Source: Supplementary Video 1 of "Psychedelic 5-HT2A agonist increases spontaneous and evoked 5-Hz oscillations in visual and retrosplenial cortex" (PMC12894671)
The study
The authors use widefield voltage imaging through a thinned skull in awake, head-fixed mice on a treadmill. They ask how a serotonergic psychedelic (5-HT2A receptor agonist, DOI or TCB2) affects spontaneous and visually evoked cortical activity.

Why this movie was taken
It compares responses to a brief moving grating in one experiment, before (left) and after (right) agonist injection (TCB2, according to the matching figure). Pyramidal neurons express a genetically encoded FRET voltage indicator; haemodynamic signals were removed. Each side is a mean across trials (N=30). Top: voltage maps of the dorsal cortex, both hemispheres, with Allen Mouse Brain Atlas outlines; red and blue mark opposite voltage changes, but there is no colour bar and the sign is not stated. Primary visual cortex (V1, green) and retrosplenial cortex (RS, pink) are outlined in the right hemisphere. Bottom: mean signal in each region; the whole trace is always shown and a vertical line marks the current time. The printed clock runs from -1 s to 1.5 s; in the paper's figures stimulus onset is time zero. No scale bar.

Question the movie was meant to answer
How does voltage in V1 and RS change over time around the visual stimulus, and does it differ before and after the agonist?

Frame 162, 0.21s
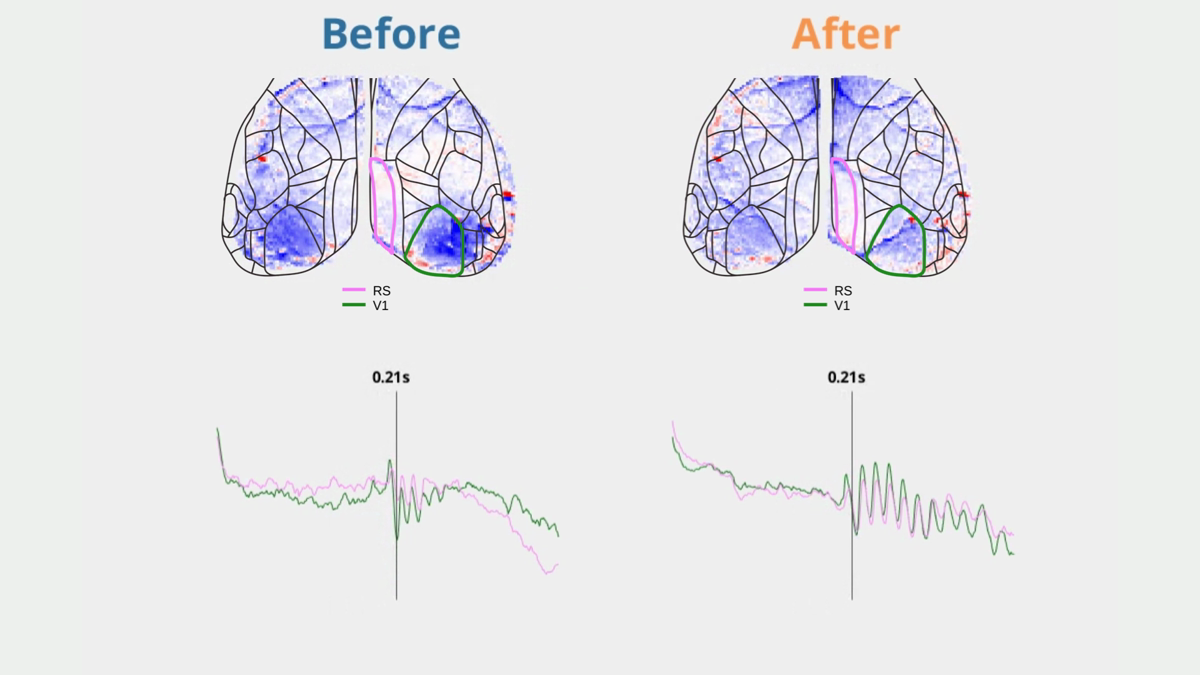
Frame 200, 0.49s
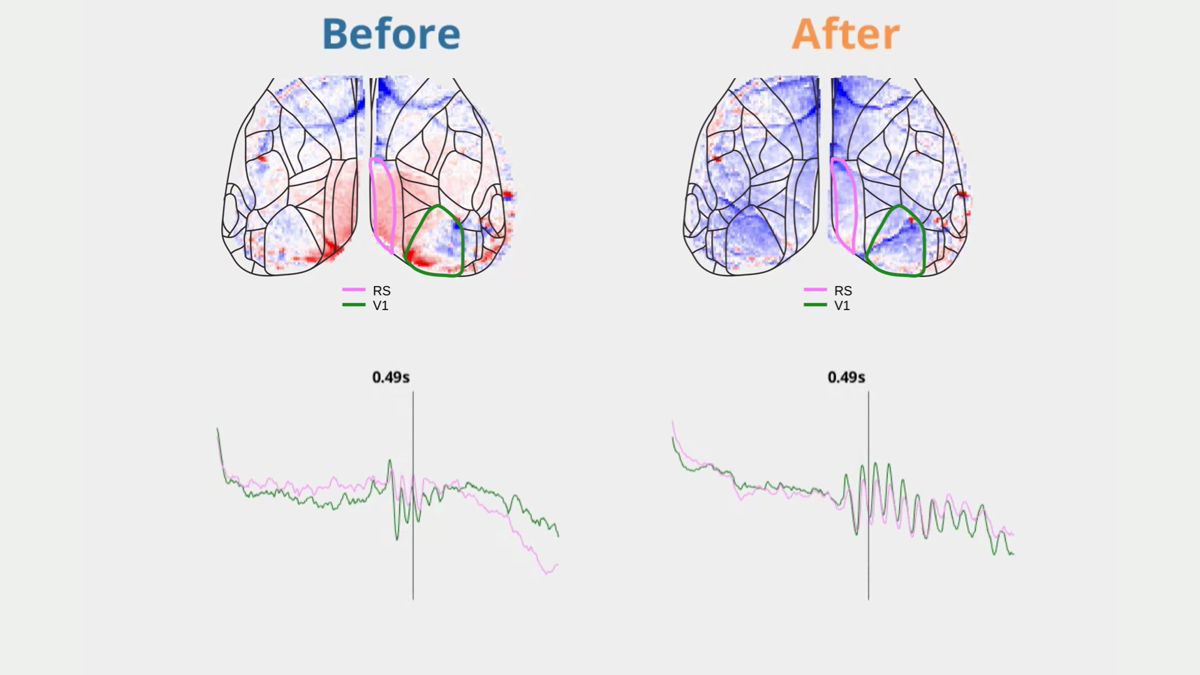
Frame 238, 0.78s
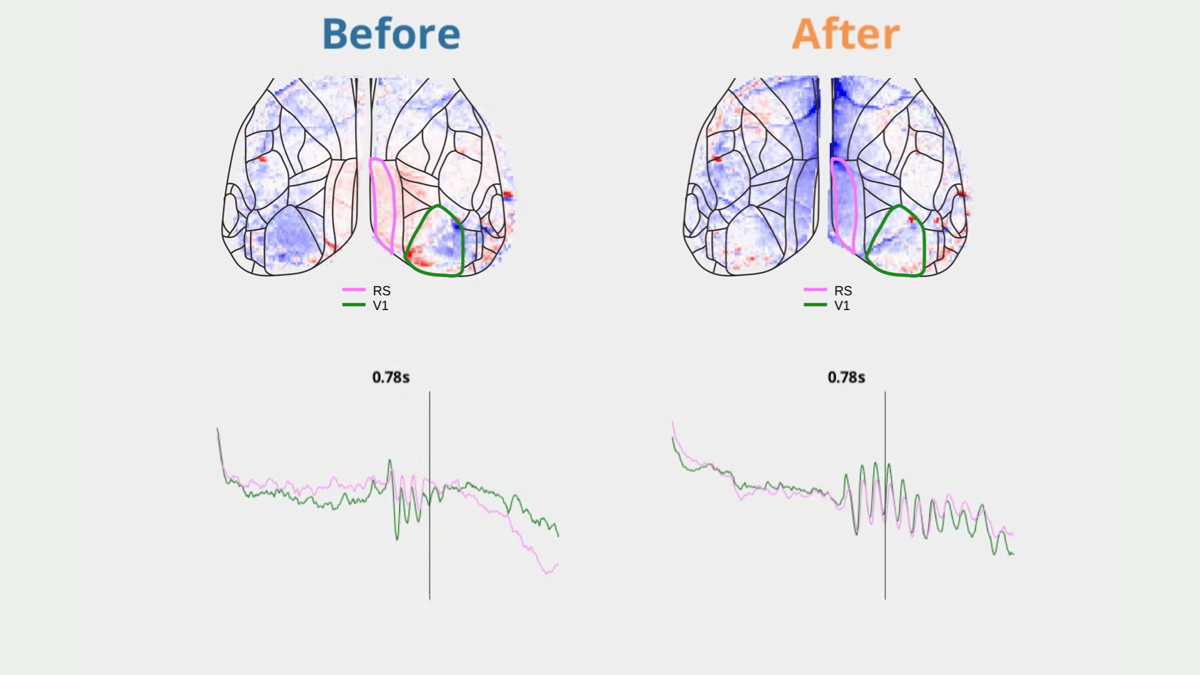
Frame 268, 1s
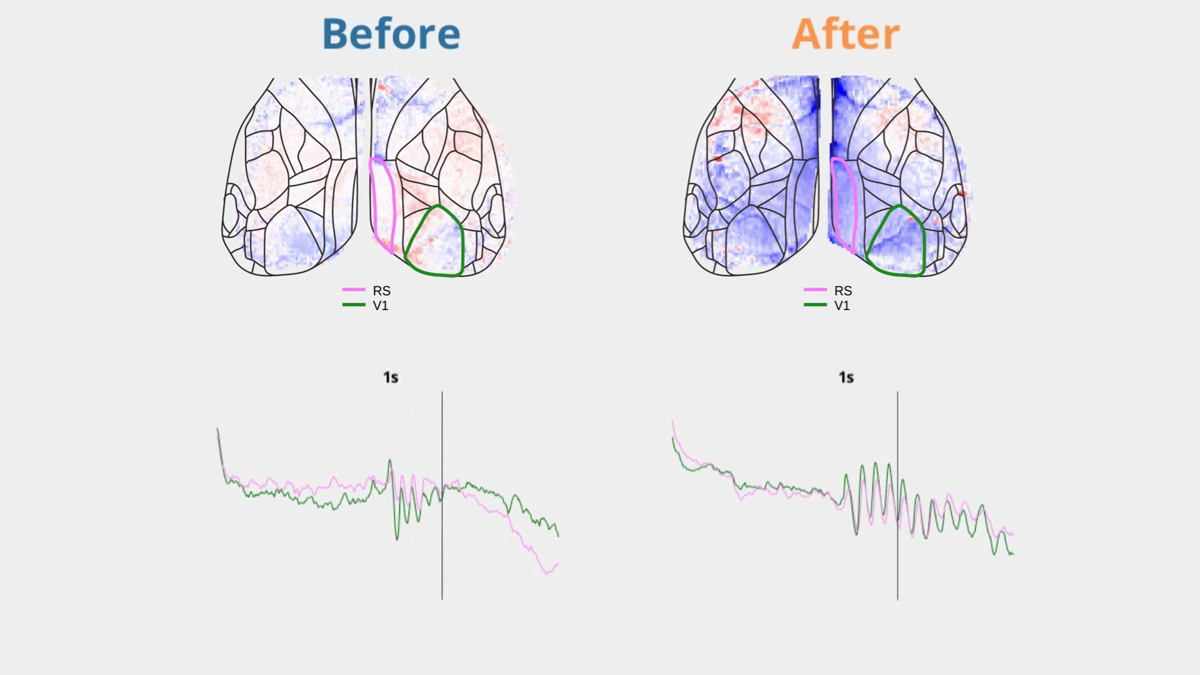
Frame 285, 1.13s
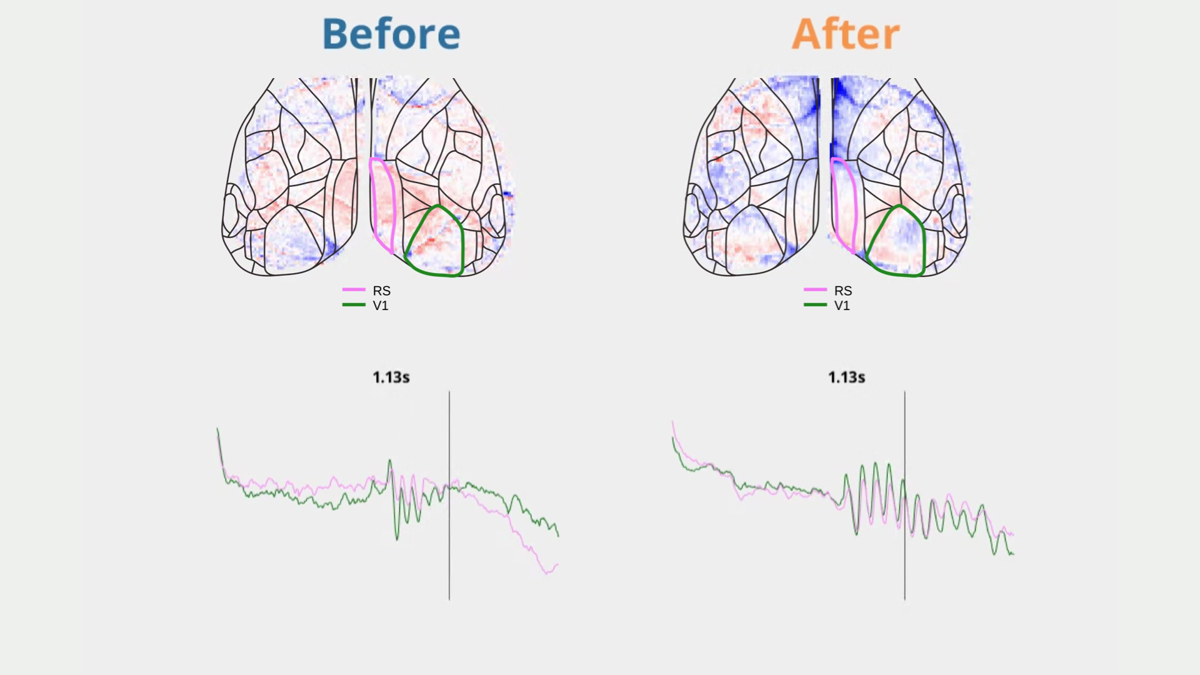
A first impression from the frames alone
A brief grating sets off a long train of V1-RS cycles after the agonist that stays aligned across trials to the end of the drawn trace. Seen: the grating marker is gone by 0.21 s. Before the agonist, V1 makes about three strong cycles and is almost quiet by 1 s. After it, V1, its counterpart and RS keep alternating through 1.5 s, and the drawn trace still swings past the movie's last time marker up to its own end. Known: an average of 30 trials shows a rhythm only if its phase stays aligned to the stimulus. Inference: the after-agonist circuit keeps precise timing for many cycles with no visual drive, like a weakly damped or self-regenerating loop (recurrent cortical or thalamocortical). A few strongly oscillating trials could also dominate the mean.

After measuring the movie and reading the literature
Brief grating triggers longer brain rhythm after psychedelic
In one mouse session, after a psychedelic-like drug a 0.2 s visual grating is followed by about ten slow voltage cycles in visual and retrosplenial cortex that still show in the trial average almost 3 s later, against three or four clear cycles before the drug; the authors already plot and report this lengthening.

What cannot be tested comes first: this movie has no companion, no single trials and no control group, so alignment across trials, receptor specificity and any loop mechanism stay untested.

What the first reader saw is real in this one session. Before the agonist, a 0.2 s grating is followed in the 30-trial mean by a few V1 voltage cycles that fade by about 1 s. After it, eleven peaks can be counted in both V1 and retrosplenial cortex, the last at 2.83 s in a trace that ends at 3 s. At 1.5-2.5 s the rhythm is several times its pre-stimulus level. The maps agree independently: both visual cortices swing together (r = 0.99), and motor patches move only weakly. Retrosplenial cortex does not take turns with V1; it trails by about 30 ms, in the same direction as the paper's 15-18 ms.

This is the paper's own result. Its abstract names greater temporal persistence, Fig. 3a-iii draws the same train to 3 s, and single-trial bouts lengthen (109 and 189 trials), with the mean rising in 7 of 7 experiments. So the drug condition does not merely line up unchanged bouts.

How precisely trials stay aligned is open. Equal trials differing by only 0.2 Hz would have lost alignment by 2.5 s, which favours tight timing; a few trials of five-fold amplitude could also leave a visible mean. Against widespread alignment, very few detected after-drug bouts exceed 2 s. Nor are long bouts unique to the drug: one before-drug trial reaches about 2.8 s, and Fig. 1c shows long evoked bouts with no drug mentioned.

The cause is also open. A damped fit gives a decay constant near 2 s instead of 0.4 s, but fits loosely. No saline group was run, although a reviewer asked for one. Familiar stimuli evoke the same rhythm, and serotonin-transporter loss lengthens it. The example is probably the longest-lasting session, in an animal on its fifth experiment (inference), so it overstates the typical effect.

Two details are plotted but not discussed. The after-drug rhythm slows from about 4.1-4.5 to 3.1-3.5 Hz in both areas, matching the falling ridge in Fig. 3c. One published single trial also slows, though its injection state is not given, so the slowing may belong to any long bout. And the six after-drug trials labelled 'no oscillation' show late cycles. A detector fixed at 4.8-5.2 Hz may therefore undercount late activity; single-trial frequency tracking would tell.

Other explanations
1. A few large or long trials carry the late mean (about 40%). For: in simulation, 5 of 30 trials at 5x amplitude and random phase give a mean of 0.37, 95th centile 0.69; few detected bouts exceed 2 s. Against: an even SEM band over 24 trials in Fig. 3a-iii, but slow drift swamps that SEM, so it settles nothing; and the 6 'no oscillation' trials also show late cycles.
2. Only alignment changes, single-trial bouts unchanged (<5%). Against: single-trial durations lengthen.
3. Injection, time, repeated viewing or state instead of the receptor (20-25% as main contributor). For: a reviewer asked for saline and none was added; no antagonist, pupil or running data; visual experience induces the same rhythm. From its 6 s trials, the movie's session is probably the 'experiment number 5' point with the longest after-drug duration (inference). Against: the authors saw no trend with trial number, and TCB2 exceeds DOI in power and probability, though not significantly in duration (p = 0.0796).
4. Blood-flow, movement or display artefact (<5%). Against: strongest in bilateral V1 and RS, weak in motor patches, weak before the stimulus, consistent V1-to-RS lag.

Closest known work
Nearest: PMC12894671 (source, opened): the same experiment and conclusion. Left as new: only the unremarked slowing and the visible late cycles in 'no oscillation' trials.
PMC8018737 (opened at passages): familiar gratings evoke ~5 Hz V1 membrane oscillations outlasting the stimulus, three to four cycles, inter-trial phase coherence about 0.7. Same stimulus-locked rhythm; no drug, shorter train.
PMC7575641 (opened at passages): longer, less specific familiarity-evoked theta in serotonin-transporter knockouts; genetic and experience-dependent, and its summary table lists lower low-frequency ITPC in the mutants.
PMC10790627 (opened at passages): 4-8 Hz oscillations in V1 and higher visual areas after a 200 ms stimulus; inactivating LM reduces post-stimulus V1 oscillations. No drug, no RSC.
PMC10253917 (opened at passages): voltage imaging with another 5-HT2A agonist, on shaking in motor cortex; a different rhythm.
PMC12236502 (preprint of the source): not opened.

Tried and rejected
A first trace extraction failed on array size; the next clipped the top of the traces, so peaks were re-read from an uncropped extraction. A chirp fit to the before-drug RS trace gave an implausible rising frequency and was ignored; the after-drug fits explain at most 66% of variance. The published SEM could not bound phase scatter because slow drift dominates it. Fig. 3a and Supp. Fig. 4a peak times were read by eye. My 30 ms V1-RS lag in the mean is longer than the paper's 15-18 ms; trace-reading precision (one column is 17 ms) may explain it. Searches for a thalamocortical 3-5 Hz paper and other psychedelic visual-evoked rhythm papers found no closer open match.

